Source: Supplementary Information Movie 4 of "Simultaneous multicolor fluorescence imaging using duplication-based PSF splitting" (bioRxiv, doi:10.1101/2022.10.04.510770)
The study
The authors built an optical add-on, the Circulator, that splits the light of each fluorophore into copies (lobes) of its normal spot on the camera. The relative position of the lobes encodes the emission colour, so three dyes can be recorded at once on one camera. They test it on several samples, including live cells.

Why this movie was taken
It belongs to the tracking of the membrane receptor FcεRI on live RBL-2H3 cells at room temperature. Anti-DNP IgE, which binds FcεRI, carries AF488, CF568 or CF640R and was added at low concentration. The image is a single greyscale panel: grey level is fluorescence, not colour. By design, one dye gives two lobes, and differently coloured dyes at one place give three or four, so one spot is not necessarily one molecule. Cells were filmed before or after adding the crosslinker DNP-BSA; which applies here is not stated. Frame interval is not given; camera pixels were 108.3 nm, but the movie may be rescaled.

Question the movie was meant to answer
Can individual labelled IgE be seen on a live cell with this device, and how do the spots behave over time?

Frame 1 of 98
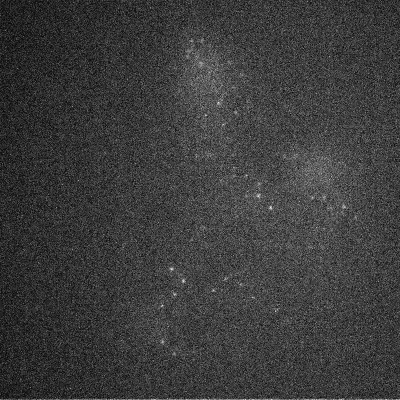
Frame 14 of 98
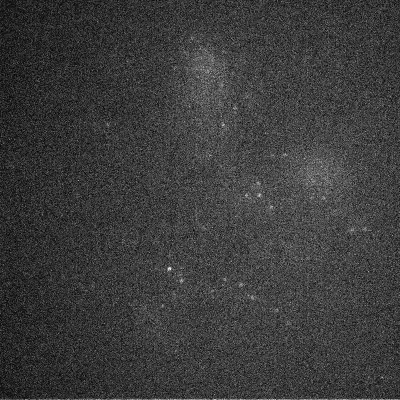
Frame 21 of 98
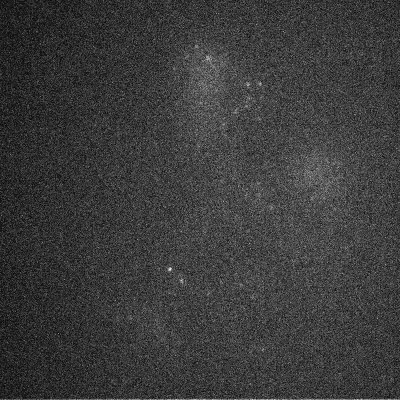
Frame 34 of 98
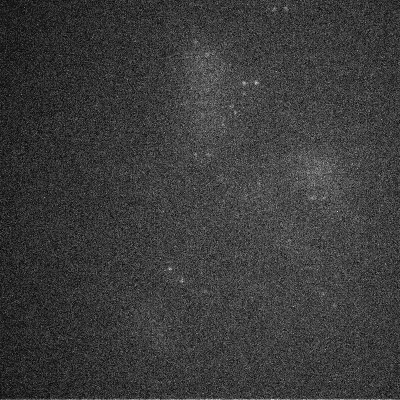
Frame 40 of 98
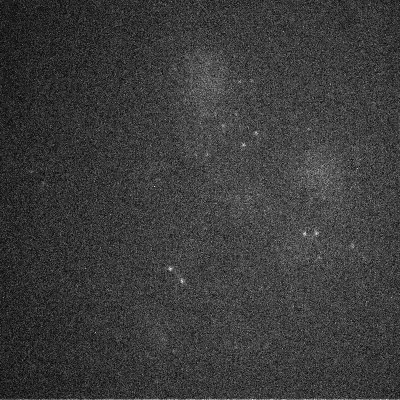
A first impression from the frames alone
All three multi-spot groups fit one lobe template, as expected of co-located dyes. Seen: the side-by-side and down-tilted twins (frames 74-94) share the right lobe of the side-by-side twin. The side-by-side and up-tilted twins (frames 92-94) share its left lobe. The early four-spot group has its up-tilted twin starting at the left position and its down-tilted twin at the right position, one lobe spacing apart on the same row, exactly where one common origin would put them. The frame 70 four-spot group is off this template by most of a lobe spacing. Inference: the early group is probably a genuine site with two dyes (perhaps three, since a side-by-side twin would be hidden under two of its lobes), while frame 70 shows near neighbours. Registration therefore separates co-location from proximity, a test the notes did not apply.

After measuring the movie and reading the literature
Multi-spot groups match the device's known spot pattern
Two of the three named spot groups hold two differently coloured dyes at the same place within the instrument's precision, and in one the dyes travel together; the third is too brief to decide, and this pattern is what the device was designed to produce.

Two tests this claim needs could not be run: a bead calibration for this movie, and a comparison before and after crosslinker. The result is therefore about position and motion, not about receptor chemistry.

Each dye appears as two spots whose relative position gives its colour. Two dyes at one place should fall on a fixed four-position pattern. The first reader said three groups do and the frame 70 group does not.

Three of three groups fit the pattern, measured from all twins in the movie. In the early group both twins match their vectors to 0.1 px and share an origin to about 0.7 px. In the right-hand group the two spots that the dyes do not share keep their offset to about 0.5 px. Blindly detected in 20 frames, they move about 12 px together, with step correlations of 0.87 and 0.81, while two other sites move only 2-3 px. The late group shows all three spots in three frames only, short of the authors' four-frame rule. The frame 69-70 pair is 8.8 px off pattern; its red member is the right-hand red seen with an orange partner at other times.

Some measurements go against a clean reading. Both good groups miss the template by more than fit error. The misfit has the same sign, so a colour registration offset is likelier than real separation, but that is inference. The longest isolated red site leaks a steady 10-14% into the left spot, and green and orange twins in movie 3 show extra spots at 9-10% against 1%. The late green-orange group could therefore be leakage or chance. In the right-hand group the shared spot equals the sum of the others, which leakage would also give.

Leakage still fails for the two good groups: the two colours do not keep a constant ratio (chi2 201 on 21 and 50 on 19), while five same-dye controls give 0.7-1.8 per degree of freedom. Random nearby positions match in 0.2-0.4% of trials. A hidden third dye is not needed.

So two of three groups are very probably two-colour co-locations, and one of these is shown to move as a unit. Whether either is a receptor complex is untested; the early site never moves and may be stuck material.

None of it is new. Figures 1b, 4c and S5 show this pattern, and the Methods apply a one-pixel, four-frame rule. Co-moving two-colour IgE aggregates were already published with quantum dots. It is a sound check of the instrument, of low interest as a discovery.

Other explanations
1. One dye leaking into a third lobe. For: in the right-hand group R tracks L+D (chi2 39 on 21, r 0.93), as leakage also predicts. The longest isolated red site shows a steady 10-14% at L, another about 20%, others about zero or below. Isolated greens show up to 15% at R, and Fig. S1's green dichroic edge lies near 555 nm, which would pass the AF488 tail (inference). The early site keeps L at about 30-40% of D, faintly, in frames 36-98. Against: L/D varies about 0.3-2 in the right-hand group and constant ratios fail at 2 of 2 sites while 5 same-dye controls nearly pass. Isolated oranges show D of 3-9%, or below zero. Right-hand and early about 3-5%; late about 35%.
2. Chance overlap. Against: control 0.2-0.4%, and 20 frames of co-motion. Right-hand 2%, early 5%, late 20%.
3. Stray lobes: below 1% of signal and at other positions (Fig. S5). Under 1%.
4. Co-location without a complex (stuck antibodies or debris). The early site does not move, so co-motion cannot be tested there: about 45%.
5. True separation of about 60 nm instead of a registration offset. The same-sign misfit in 2 of 2 groups favours registration, but without beads this is not excluded.

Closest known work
Nearest: the source preprint 10.1101/2022.10.04.510770 (opened): same device, cells, labels and co-registration rule. Left over: only the description of these particular groups.
PMC3661486 (opened): quantum-dot IgE on RBL cells, two-colour dimers and a trimer in correlated motion after crosslinking, colour used to tell proximity from interaction; differs in probe and hyperspectral readout.
PMC10356854 (opened): dual-colour co-diffusion with explicit registration error; different protein.
PMC4643199 (not opened; abstract): true receptor association against chance co-location.
Nothing is left as new in kind.

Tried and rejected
Seeded fits as proof of co-motion: replaced by blind detections, same result. Whole-field drift: 2 of 2 reference sites ranged only 2-3 px. Constant-ratio leakage: rejected at 2 of 2 sites with same-dye controls; the noisiest control still gave 118 on 67, so the chi2 is somewhat optimistic. Hidden third dye: not required. Whole-frame autocorrelation: spoiled by a border row, replaced by spot pairs. Late-group photometry first used wrong coordinates, redone; a check failed part-way. Movie 1 candidate fiducials: 2 found, up to about 1.2 px from that movie's own template, so they do not tighten the limit.

